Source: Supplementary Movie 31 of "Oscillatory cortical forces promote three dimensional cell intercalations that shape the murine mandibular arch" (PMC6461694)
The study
The authors image live, intact mouse embryos at about embryonic day 9 to 9.5 to ask how the mandibular portion of the first branchial arch, a core of mesenchyme covered by a single-layered epithelium, acquires its shape. They combine live imaging, mechanical measurements and mutants.

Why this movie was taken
It belongs to the tests of Piezo1, which encodes a mechanosensitive ion channel. The text cites it for cytosolic calcium in Piezo1-/- embryos. Embryos were incubated with a calcium indicator; the green signal fits Fluo-8 AM (brighter when cytosolic calcium is higher), but the movie's own legend was not available. A single confocal plane is shown in one panel, with no wild-type panel alongside. The exact arch region and tissue layer are not labelled. There are 7 frames; the printed clock runs from 00:00:00 to 00:30:00, read as 30 min, so about 5 min per frame. No scale bar is visible.

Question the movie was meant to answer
How does the cytosolic calcium signal of individual cells behave over time in the mandibular arch when Piezo1 is absent?

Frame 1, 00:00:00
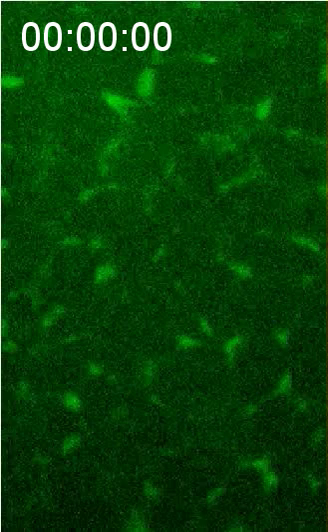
The mandibular arch at this stage is a core of mesenchyme, largely neural crest-derived, under a single-layered epithelium, and its shape depends on how those cells move and pull on one another. In other cells, membrane tension opens Piezo1 and lets calcium in; release from the endoplasmic reticulum can amplify that rise, while pumps return calcium to rest. Through calmodulin and myosin light chain kinase, such rises can tune actomyosin contraction, linking tissue force to cell behaviour. These embryos lack Piezo1, so the test is whether individual cells still vary their cytosolic calcium without it.

At the start, calcium signal is uneven from cell to cell: a scattered minority shines well above its surroundings, while the tissue between stays dim, probably filled with cells near resting calcium or poorly loaded with dye. The bright cells are spindle-shaped, rounded or branched, as in the three-pointed cell beside an oval one, and they do not form a continuous sheet, so they are probably mesenchymal. Loss of Piezo1 therefore does not abolish indicator signal, and other channels or internal stores could supply calcium. Because Fluo-8 brightness also reflects dye loading and focus, only change within the same cell over time can reveal calcium dynamics, and five-minute sampling would miss brief spikes.

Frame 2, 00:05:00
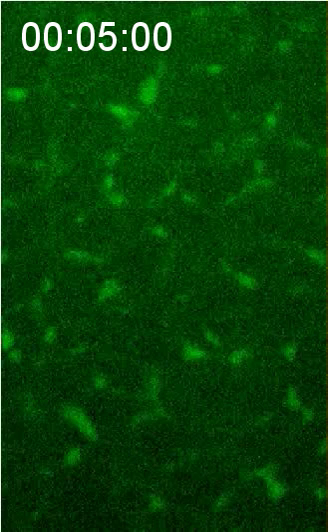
Most of the brightly loaded Piezo1-/- cells hold their calcium signal over these five minutes: the oval cell, its three-pointed neighbour and many scattered cells farther into the tissue are still bright. A calcium spike in many cell types lasts seconds to a minute or so, so this persistence fits a sustained level or heavy dye loading better than a single transient caught by chance, although repeated spikes between frames cannot be excluded.

A minority changes. Below the three-pointed cell, a faint curved profile gives way to several compact bright spots, and just beyond them a compact cell appears where almost nothing was visible, the clearest gain of the interval. A nearby thin spindle is no longer recognisable, and deeper in the field a rounded cell now appears as a longer, larger body. These could be calcium rising or falling, or cells changing shape, but the whole group has shifted together by about a third of the oval cell's length, so the plane may also be cutting the same cells at a different depth. No coordinated wave is seen; whether individual cells fluctuate without Piezo1 remains unsettled.

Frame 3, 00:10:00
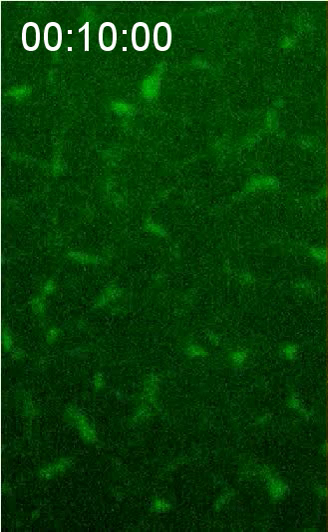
Individual Piezo1-/- cells now change in opposite directions while others hold steady. The oval cell has kept its signal for ten minutes, and its tapering process, faint five minutes ago, is clearer. The three-pointed cell beside it is still bright but has lost its lower arm and about a quarter of its starting contrast. The compact spots below it have faded to a blur after one bright frame, whereas the compact cell beyond them persists in a longer outline, and a bright tapered cell deeper in the tissue is reduced to a faint spot. Meanwhile, a dim, slender cell on the far side of the field has become a brighter, thicker body.

Uniform bleaching or dye loss cannot explain brightening beside dimming. Asynchronous calcium rises and recoveries could, probably fed by stores or other channels. However, the three-pointed cell's changed outline and a compact cell far below that now appears elongated suggest that cells are moving or being cut at another depth. Cell-autonomous calcium fluctuation without Piezo1 is therefore plausible, but not established.

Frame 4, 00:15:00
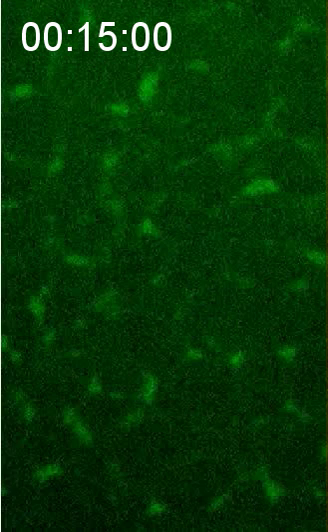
The Piezo1-/- cells begin to lose brightness as a population, while a few neighbours still change against that trend. The oval cell remains bright but is about a tenth weaker above its surroundings than five minutes ago. The three-pointed cell beside it, now a short spindle, drops by about a quarter, to little more than half its starting contrast, so only the oval cell has nearly held its signal for fifteen minutes. The thick far-side cell holds or slightly gains. Tissue between the bright cells also darkens a little, which points to bleaching, dye loss or a depth change shared by the field at least as readily as to falling calcium.

In the lower tissue, a diffuse two-part profile resolves into a brighter, compact curved cell beside a separate, dim spindle, while a broad cell higher up fades into a hazy patch and the long cell between them loses about a fifth of its contrast. With no wave linking them, the opposite changes could be independent calcium changes. But brightening comes with sharpening and dimming with blurring, as expected if mesenchymal cells move into or out of the plane. The oval cell's tapering process is also barely visible, through retraction or a different section. So this interval adds little support for calcium fluctuation.

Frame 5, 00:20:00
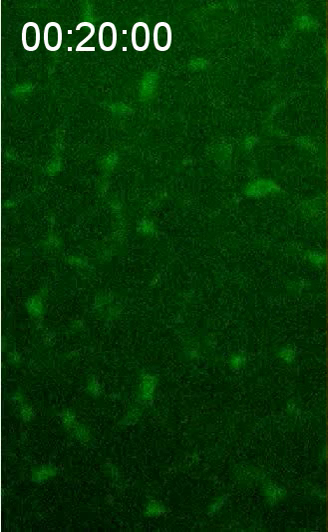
Many Piezo1-/- cells dim together over this interval, gradually and without a wave. The oval cell, which had nearly held its signal for fifteen minutes, now loses about a fifth of its contrast, and the spindle left from its three-pointed neighbour loses over a third and looks more drawn out. About twice as many traceable cells fade as brighten, while the tissue between them hardly changes. A broad fall toward resting calcium could look like this, but so could bleaching or leakage of dye from the brightest cells.

Some cells escape the trend: the thick far-side cell and the curved cell in the lower tissue hold their signal. The compact cell below the oval one looks rounder, with a thin, faint profile near its upper side that has scarcely changed, so protrusion cannot be claimed. Several small cells in the lower tissue fade. Near the upper far edge, one cell brightens as the profile beside it fades, which could be opposite calcium changes, a cell shifting position or a new section through both. None of these changes is a clear calcium rise and recovery in one cell.

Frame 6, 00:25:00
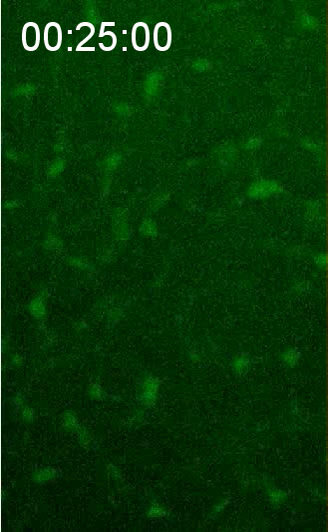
This is the quietest interval so far: most Piezo1-/- cells change little, with no wave or shared rise. The thick far-side cell and the curved cell in the lower tissue are unchanged, and the cell near the upper far edge that brightened last time stays about as bright. That persistence fits a sustained calcium level or dye load better than a brief transient caught once, though repeated spikes between frames remain possible. The oval cell slips a little further, to about three-fifths of its starting contrast, so it is fading slowly rather than holding a fixed level. The compact cell below it weakens by about a fifth.

Bright cells largely keep their spacing as the field shifts slightly together, so drift or bulk tissue movement is likelier than neighbour exchange. Two faint elongated profiles become clearer in mid-tissue, one beside the compact cell and one just above it. The upper one lies where a thin process seemed to reach toward that cell, so it may be a separate cell rather than a protrusion. Both are too dim and blurred to count as calcium rises.

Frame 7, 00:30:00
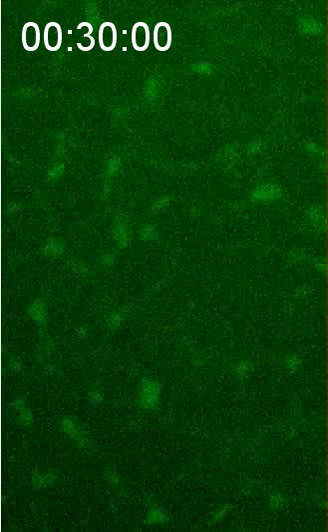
Over this last interval the bright Piezo1-/- cells fade again while the tissue around them brightens. Signal between cells rises across the whole field, by about a fifth, and most bright cells stand out less. This could be a small, tissue-wide calcium rise, but sharp detail is lost as the field shifts again, so a change of depth or more out-of-focus light is at least as likely.

Against that haze the oval cell is still visible after thirty minutes but has less than half its starting contrast and looks softer, and the remnant of the three-pointed cell beside it is nearly gone. Another spindle, on the far side of the oval cell, becomes sharper and brighter. The thick far-side cell persists, slightly blurred. In mid-tissue, a slender cell that was only a faint streak becomes a clear spindle, whereas the compact cell below it fades, as do two small cells in the lower far tissue. The cell near the upper far edge keeps its brightness for a third frame. A bright lower cell broadens into a rounder, slightly dimmer profile, which fits a changing section.

Overall, many cells lacking Piezo1 show indicator signal that lasts for tens of minutes while mostly declining, and some vary against that decline. Spikes shorter than five minutes could be missed, and without a wild-type comparison Piezo1's contribution cannot be judged here.

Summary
In many cell types, Piezo1 passes calcium when membrane tension rises, and stores and pumps then shape the signal. Through myosin, calcium can tune contraction, a plausible link between force and cell movement in the arch. These embryos lack Piezo1, yet from 00:00:00 a scattered minority of cells, probably mesenchymal, carries strong indicator signal above a dim tissue. The main trend is a slow, shared loss: the ten brightest cells fall by about 45% in contrast over the half hour, most of it after 00:05:00. The oval cell nearly holds until 00:15:00, then fades to under half its starting contrast. The three-pointed cell is compact by 00:10:00 and barely visible by 00:30:00. Against this trend, a slender far-side cell brightens by 00:10:00 and persists, and a faint lower profile becomes a compact curved cell at 00:15:00. No wave is seen. Diffuse signal rises across the field by about a fifth at 00:30:00 as detail softens. Bleaching, dye loss and section depth remain rivals to calcium.

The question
The movie answers partly. Without Piezo1, individual cells still carry cytosolic indicator signal for tens of minutes; most decline gradually, while a few brighten out of step. The decline is clearest from 00:10:00 to 00:20:00 and again at 00:30:00; divergence is clearest from 00:00:00 to 00:10:00. No cell shows an unambiguous rise and recovery, but five-minute sampling would miss short spikes. In cultured Piezo1-knockout fibroblasts, brief spontaneous calcium flickers fall by 82–94%, and those that remain in human cells come from internal stores [PMC6685976]; flickers that brief could not be scored here. One plane cannot separate calcium from depth or dye loading. Without an identified wild type, the movie cannot show whether fluctuation is reduced.

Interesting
1. Only a minority of cells is bright throughout. They could form a state with high resting calcium, be dying, or simply hold more dye. I am confident of the pattern, not its cause. A ratiometric or genetically encoded sensor, ionomycin calibration and a death marker would distinguish these.

2. Bright cells fade together, yet a few resist: the three-pointed cell loses most of its signal while the far-side and lower curved cells gain. The shared fading suggests bleaching or dye loss, and Movies 27 and 28, which look similar but whose genotype is not labelled, also end dimmer than they began. The exceptions could reflect slow changes in store release or pumping, but confidence is low because outlines also change. Fast volumetric imaging with a calcium-insensitive reference dye, then store depletion, would test it.

3. Cells low in the field move steadily farther from the oval cell, by about 3–7% over the movie with only a minor part by 00:10:00, while neighbours largely keep their order. The tissue might be elongating without much cell exchange; tilt or drift could mimic this. Confidence is low. Three-dimensional tracking with a nuclear label and strain measurement, alongside wild type, would test it.

